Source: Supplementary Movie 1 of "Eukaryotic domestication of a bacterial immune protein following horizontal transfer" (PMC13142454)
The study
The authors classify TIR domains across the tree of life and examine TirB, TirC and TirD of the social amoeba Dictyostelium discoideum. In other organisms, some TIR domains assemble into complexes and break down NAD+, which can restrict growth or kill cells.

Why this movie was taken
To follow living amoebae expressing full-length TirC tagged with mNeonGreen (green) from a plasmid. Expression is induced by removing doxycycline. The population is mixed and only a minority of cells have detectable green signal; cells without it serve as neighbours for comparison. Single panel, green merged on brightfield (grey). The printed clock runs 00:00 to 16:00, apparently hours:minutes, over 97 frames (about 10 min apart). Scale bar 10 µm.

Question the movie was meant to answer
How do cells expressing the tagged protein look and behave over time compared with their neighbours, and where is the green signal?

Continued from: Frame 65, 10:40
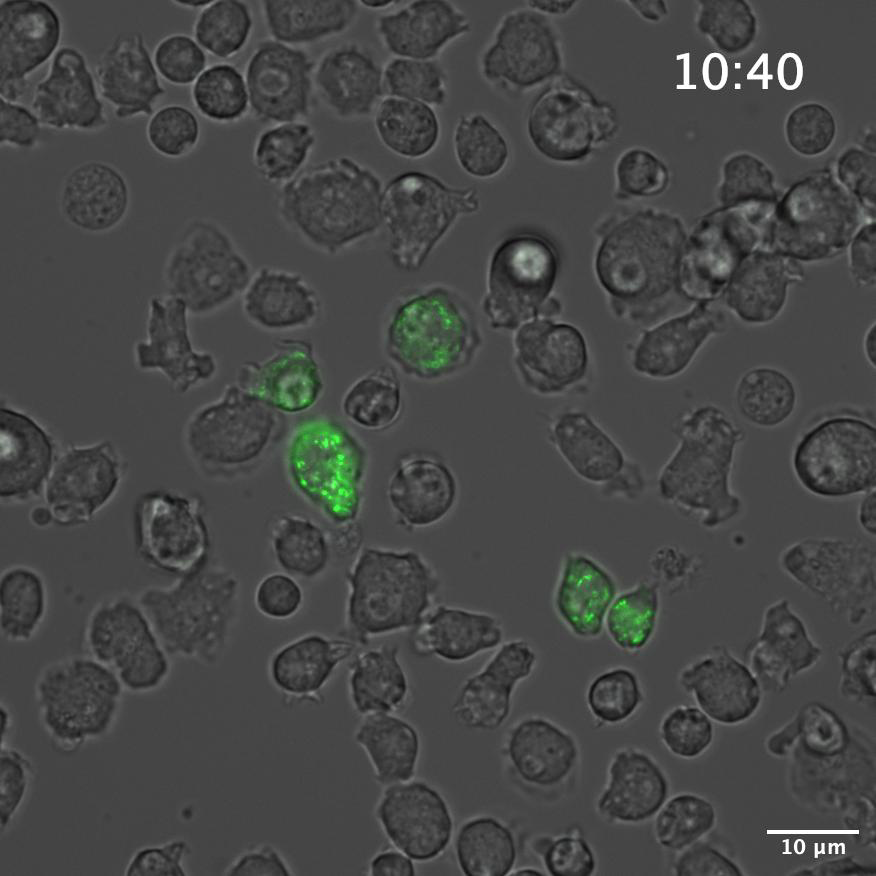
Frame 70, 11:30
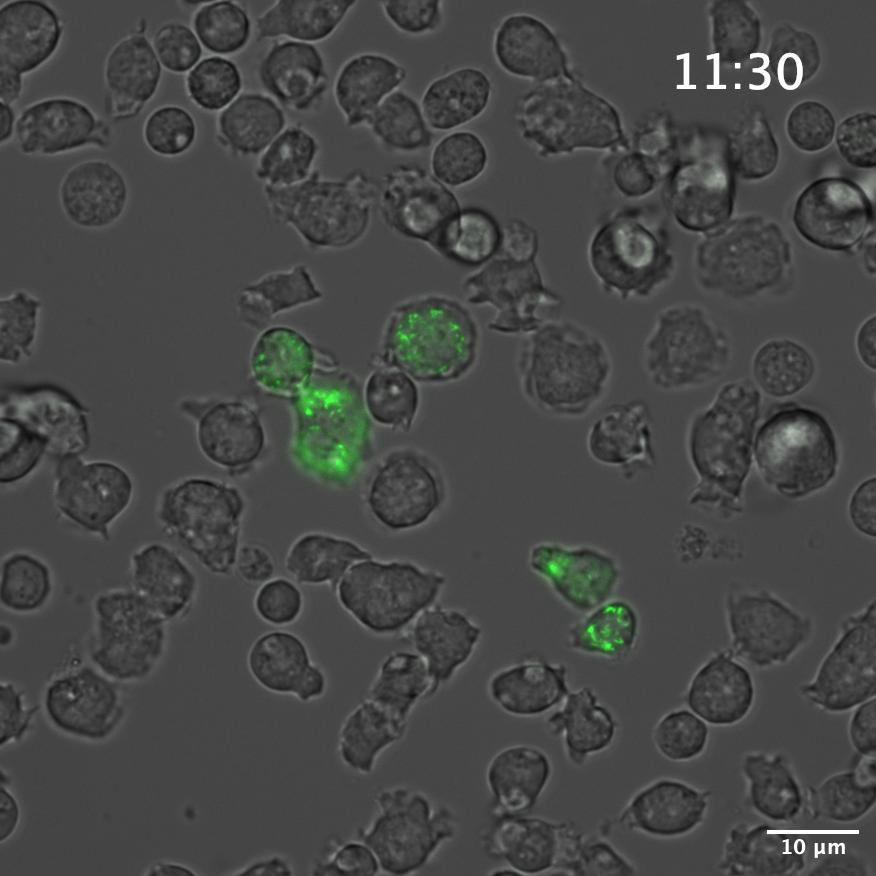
All five expressing cells remain alive and keep reshaping without dividing, but again gain little ground. The upper-right cell shows this best: it contracts, stretches with clear lobes at both ends by 11:00, spreads, elongates at 11:20, then is a broad disc within about 1 µm of where it started. Its cortex works, so the limitation may be sustained polarity or adhesion rather than force. Some unlabelled cells also stay put.

TirC in that cell outlines a round compartment about 2–3 µm wide at 11:20, but not at 11:30; the ring in its left neighbour is likewise lost by 10:50. Such turnover fits fluid-filled macropinosomes or contractile vacuoles, with TirC probably squeezed around them rather than stably coating their membrane.

The brightest cell regathers TirC into patches, hazier at 11:30, probably partly from focus, so dissolution cannot be inferred. The upper daughter stretches and concentrates TirC in its narrow end, while its sister keeps scattered puncta.

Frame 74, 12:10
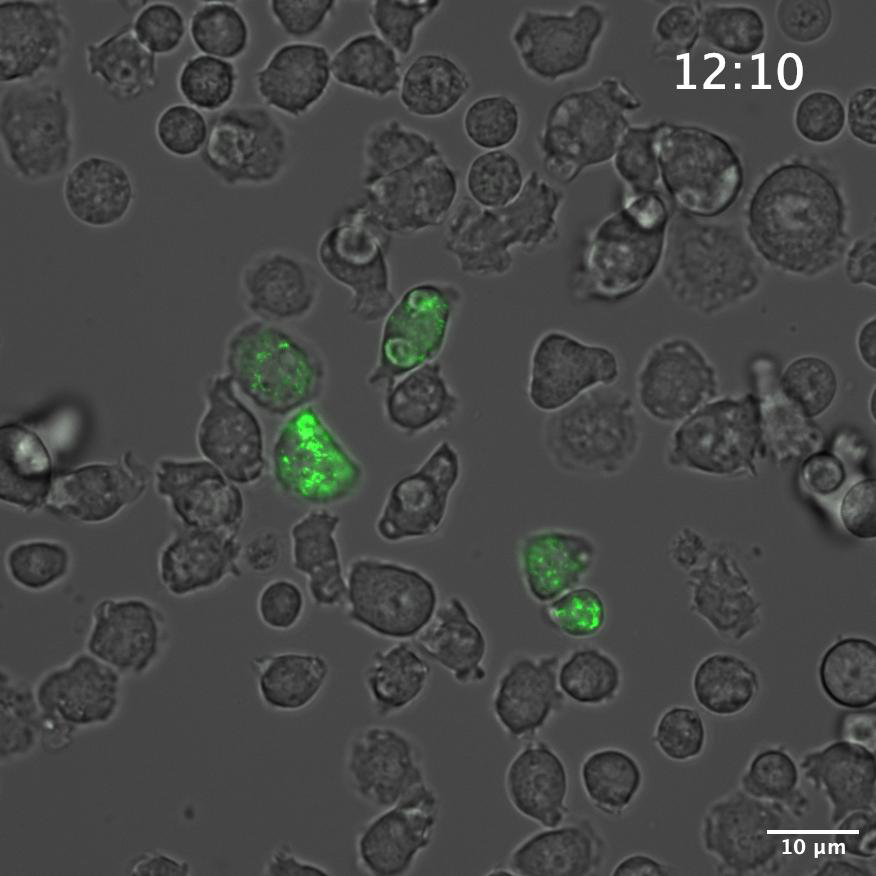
The upper-right expressing cell is forming and moving large vacuoles, so its membrane traffic still works along with its cortex. It contracts from a disc, has a ruffled, clear upper end at 12:00, and by 12:10 is elongated with a round compartment about 3 µm wide at each end. Ruffles closing around fluid would make such macropinosomes, though fusing or swelling contractile vacuoles could look similar. Their rims are also refractile in brightfield, so the rings do not show that TirC coats the membrane.

In the brightest cell, sharp TirC puncta are back by 11:40, so the haze at 11:30 was mostly focus, not dissolution. They ring a gap at 11:50, then crowd into the tapered end by 12:10. The upper daughter likewise disperses its cluster within ten minutes, favouring mobile organelles or assemblies again.

All five expressing cells survive undivided, shifting about 1–4 µm. Unlabelled neighbours typically move no further between frames, although a few range widely, so slower migration in expressing cells is not shown.

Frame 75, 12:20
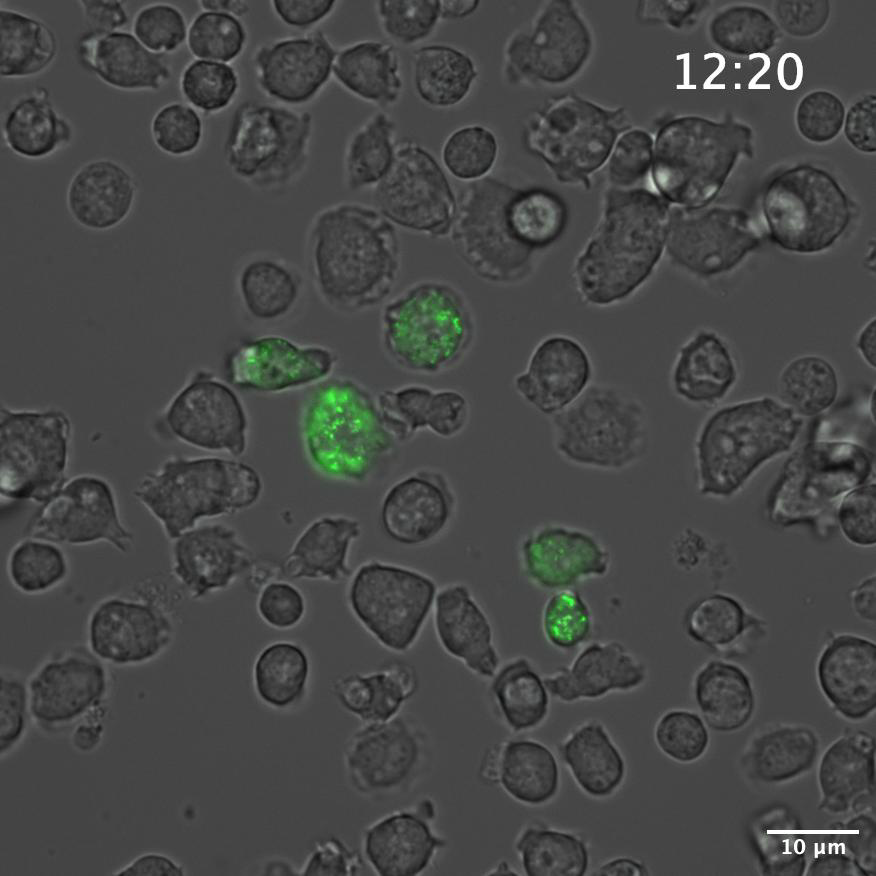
The upper-right expressing cell has lost both large vacuoles within ten minutes and rounded into a ruffled cell, shifting only about 1 µm. In other work, Dictyostelium contractile vacuoles in water usually last under two minutes before expulsion (PMC7262877), while macropinosomes also shrink after uptake (PMC10309190). With frames ten minutes apart, either could explain the loss, as could movement out of focus. No TirC ring or patch marks either former site, and puncta now lie throughout the cell, densest along one side, which supports cytoplasm squeezed around the vacuoles rather than a membrane coat.

The brightest cell broadens and moves about 4 µm toward an unlabelled neighbour, extending a clear fringe there. Its crowded TirC spreads back into puncta around a gap, so even high expression permits a substantial displacement.

The weak cell contracts from a disc into a spindle, and the upper daughter pushes out a lobe; both new protrusions are largely free of TirC. The upper daughter's puncta have faded into a diffuse signal, while its sister keeps bright clusters. All five expressing cells remain intact and undivided.

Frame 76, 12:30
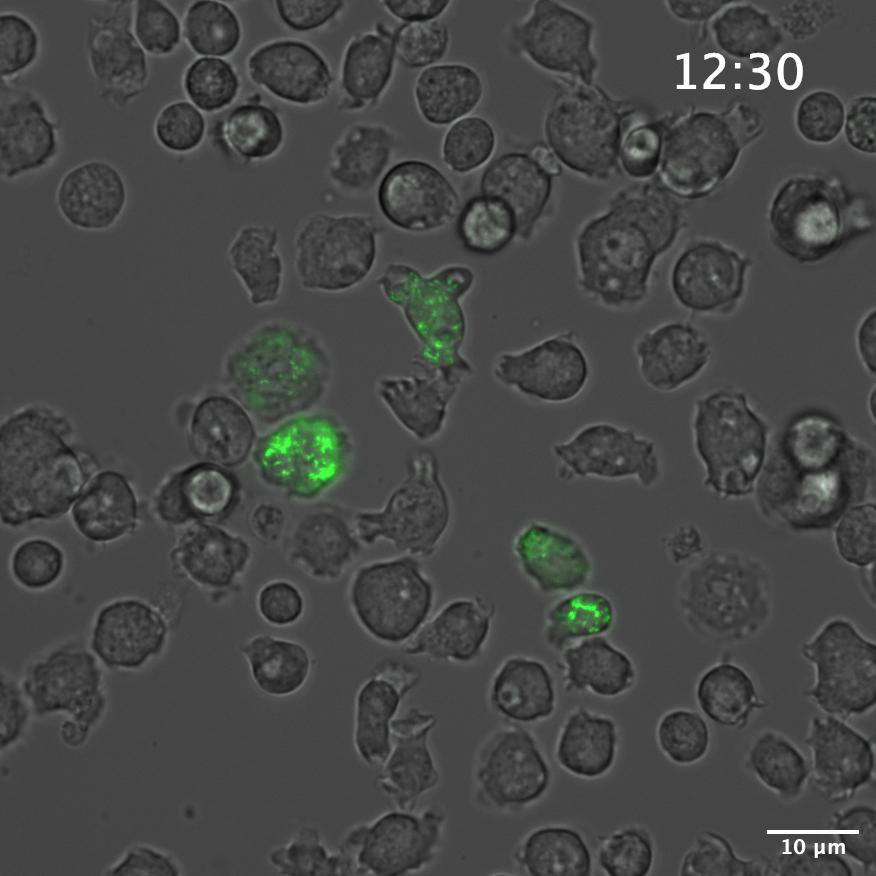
The brightest cell reverses direction, backing about 5 µm away from the unlabelled neighbour it had just approached. The previous displacement was therefore not sustained: this cell can generate force and change polarity, but its latest steps largely cancel. Its TirC regathers into dense patches on opposite sides of a central gap, another reversible redistribution.

The upper-right cell stretches from a ruffled disc to about 11 µm, with two lobes at one end and puncta crowded into the narrowing opposite end beside an unlabelled cell. The weak cell instead spreads from spindle to broad disc, so its TirC thins and dims without needing protein loss. Both shift only 1–2 µm.

The lower daughter broadens, and its separate TirC puncta now form a bright, bent chain, leaving one side nearly clear. Aligned organelles such as mitochondria, or self-assembled TirC, could produce this. Its sister has become mostly diffuse, with fine puncta gathered at one end, and its total signal is slightly lower than at 11:50, perhaps the start of TirC loss. All five expressing cells survive undivided.

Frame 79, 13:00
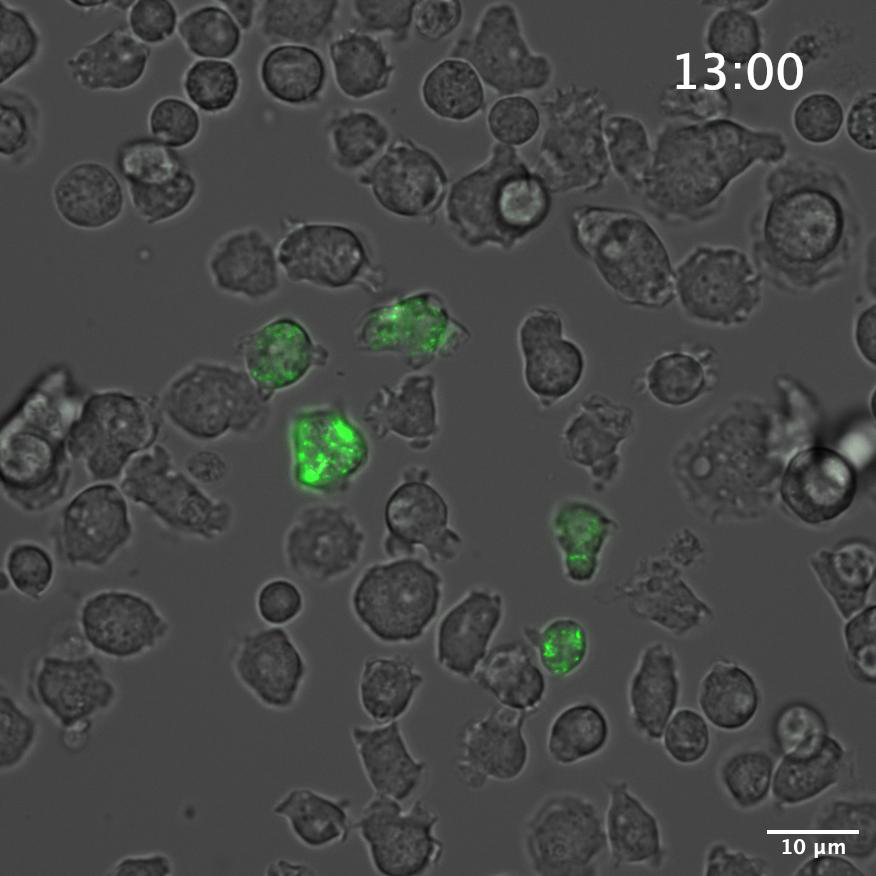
The sister cells now part clearly, moving from near contact to about 12 µm between centres, each having shifted about 4 µm, with no bridge between them. That supports completed abscission and shows that both retain some motility. In the lower daughter, the TirC chain breaks into separate puncta by 12:40, gathers along one side at 12:50, then disperses. This argues against a stable filament; a mitochondrial network rearranging or dividing, or loosely clustered assemblies, would fit. Its sister is losing TirC: its total signal is about a quarter lower than at 11:50 while the lower daughter's holds steady, so bleaching alone cannot explain it. It narrows toward one end, with a short TirC line across the neck, perhaps organelles squeezed there; this is not evidence of a new division.

The weak and upper-right cells each show rounded compartments at 12:50 that are no longer evident ten minutes later, consistent with vacuole turnover or movement out of focus. The weak cell has contracted from its disc and its TirC looks brighter, as thickening predicts. The brightest cell masses TirC at one end, then redistributes it into corner patches, shifting about 3 µm net. All five survive.

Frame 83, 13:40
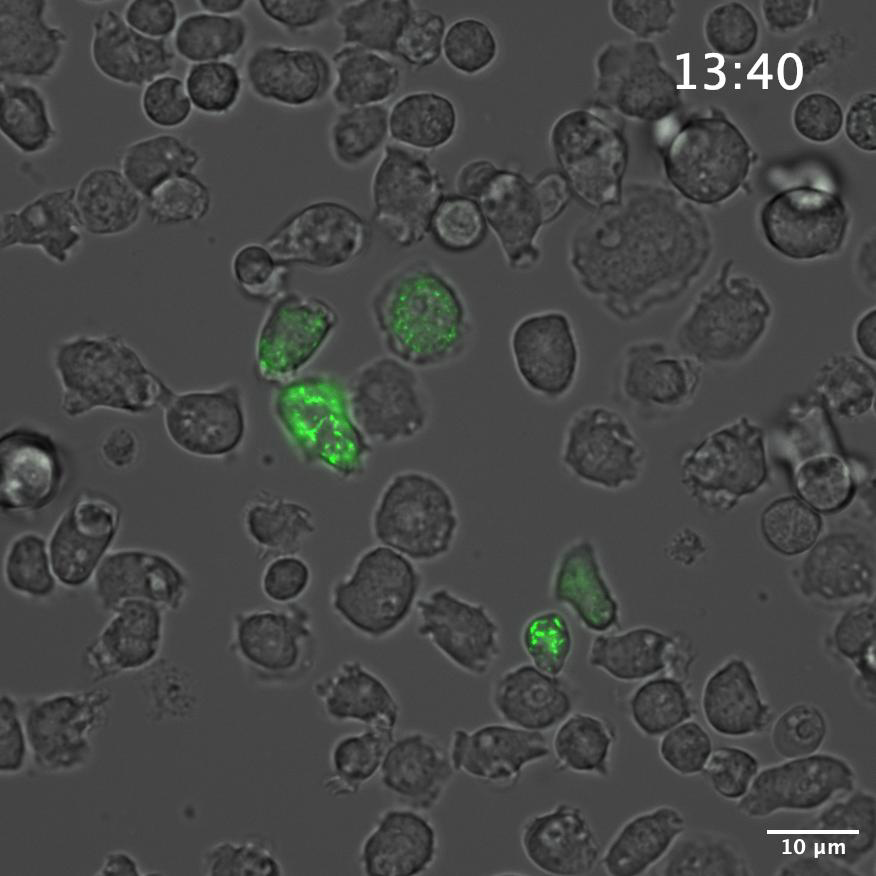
The sisters' separation does not last. The upper daughter crawls about 6 µm toward its sister, stretching into a wedge, so their centres are again about 6–7 µm apart. It divides no further: the TirC line across its neck is gone by 13:10, supporting squeezed organelles or assemblies. Its TirC is mostly diffuse, and its total signal has fallen to little more than half of its 11:50 level. The small, compact lower daughter keeps its total while its TirC goes from a ring near its edge at 13:10 to bright clumps and then short, linked rods. The two began with nearly equal, punctate TirC, so the difference arose hours after division, probably through falling synthesis or faster turnover in one sister. Later loss of the plasmid is one possible cause; focus alone cannot explain a decline over many frames.

The brightest cell rounds, draws out, forms two lobes at 13:30, then tapers to about 12 µm without splitting, shifting only about 3 µm. Its corner patches break into puncta and short strands, another reversible redistribution. The weak cell steps about 2 µm sideways and returns, while the upper-right cell contracts and respreads nearly in place. Cancelling movements, rather than lost force, thus still limit displacement. All five survive.

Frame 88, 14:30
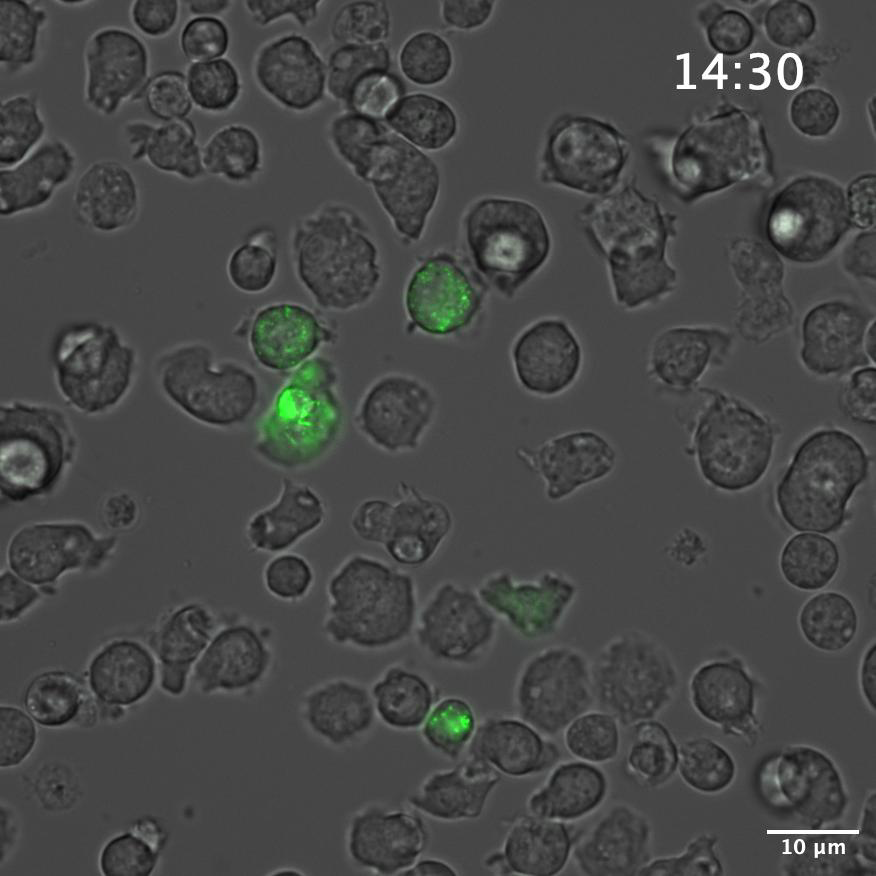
The sister cells now make the strongest migration yet seen in expressing cells. Between 14:10 and 14:20 both move about 9 µm the same way and stay side by side, passing among unlabelled neighbours that may have pushed or guided them. The upper sister then crawls about 6 µm back while the lower one stays, leaving them about 15 µm apart, their widest separation. Net travel for the lower sister is about 14 µm, and it still carries its full TirC signal, so punctate TirC does not prevent substantial displacement. The upper sister moves with less than half of the TirC signal it had at 11:50.

The lower sister's rods gather into a one-sided cap by 14:00, then become separate puncta over diffuse signal. The brightest cell packs TirC into a lobe at 14:00, scatters it by 14:10, then holds a large patch at 14:30. Its haze suggests that part of the cell lies out of focus, so overlapping puncta could enlarge this patch; new aggregation is unproven. The weak and upper-right cells reshape nearly in place, and all five survive undivided.

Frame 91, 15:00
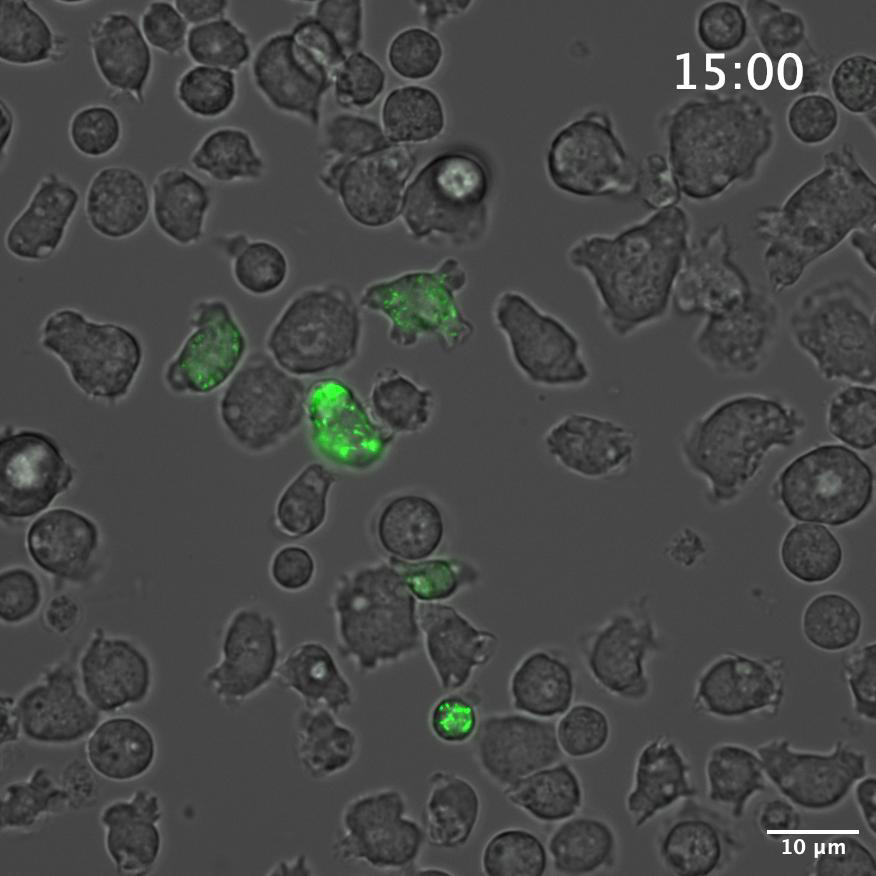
The expressing cells still crawl, and two now keep a direction across successive frames. The weak cell elongates past an unlabelled neighbour, narrows into two lobes at 14:50, then is a single tapered cell about 8 µm from its start. The upper sister covers about 11 µm, ending compact and wedged among unlabelled cells, where its diffuse TirC looks brighter, as thickening predicts. The lower sister stays small, round and almost still, its TirC changing from an edge ring to a streak to clumps. A link between punctate TirC and immobility is tempting, but this cell crawled far earlier and a similar small unlabelled cell also stays put.

The brightest cell's large patch becomes separate puncta by 14:40, so it was not a lasting aggregate. TirC then packs around a gap and spreads toward both ends as the cell shuttles, ending about 5 µm away. The upper-right cell is smooth and round through 14:50, then spreads into several lobes without a furrow. All five survive undivided.

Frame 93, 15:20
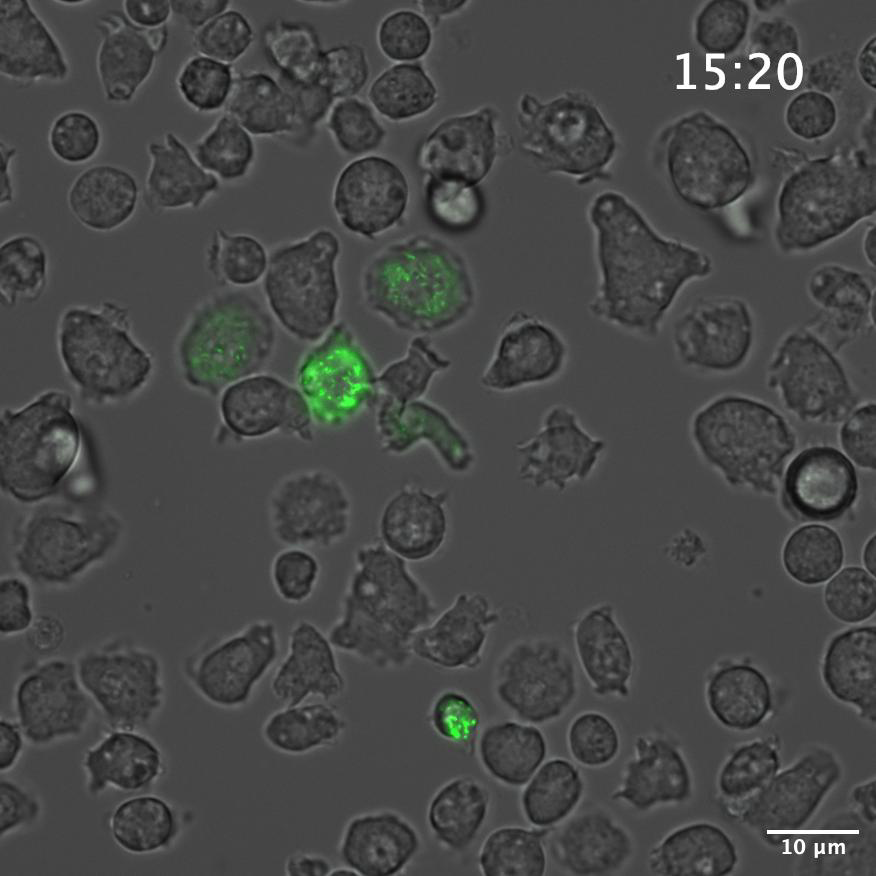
The upper sister now makes the longest sustained run of any expressing cell. It slips out from among its neighbours as a thin spindle, moving about 6 µm by 15:10 and a further 11 µm the same way by 15:20, when it lies bent with one end against an unlabelled cell. Its mostly diffuse TirC dims as it thins, but its total signal is also only about 40% of its 11:50 level, so the run shows persistent polarity in a cell that has lost much of its TirC. Its sister, with TirC nearly undiminished, hardly moves but becomes slightly oval, gathering TirC into rods on one side; they are now about 32 µm apart. This adds to the association between clustered TirC and immobility, but two cells cannot show cause.

The upper-right cell holds a round, TirC-outlined compartment at 15:10, absent by 15:20, when it is a broad disc. Flattening reveals many short TirC rods around its centre, resembling mitochondria, with a clear rim. The weak cell also flattens and dims. The brightest cell contracts, merging its patches visually, then shows linked puncta and rods around a gap after shifting about 5 µm. All five survive undivided.

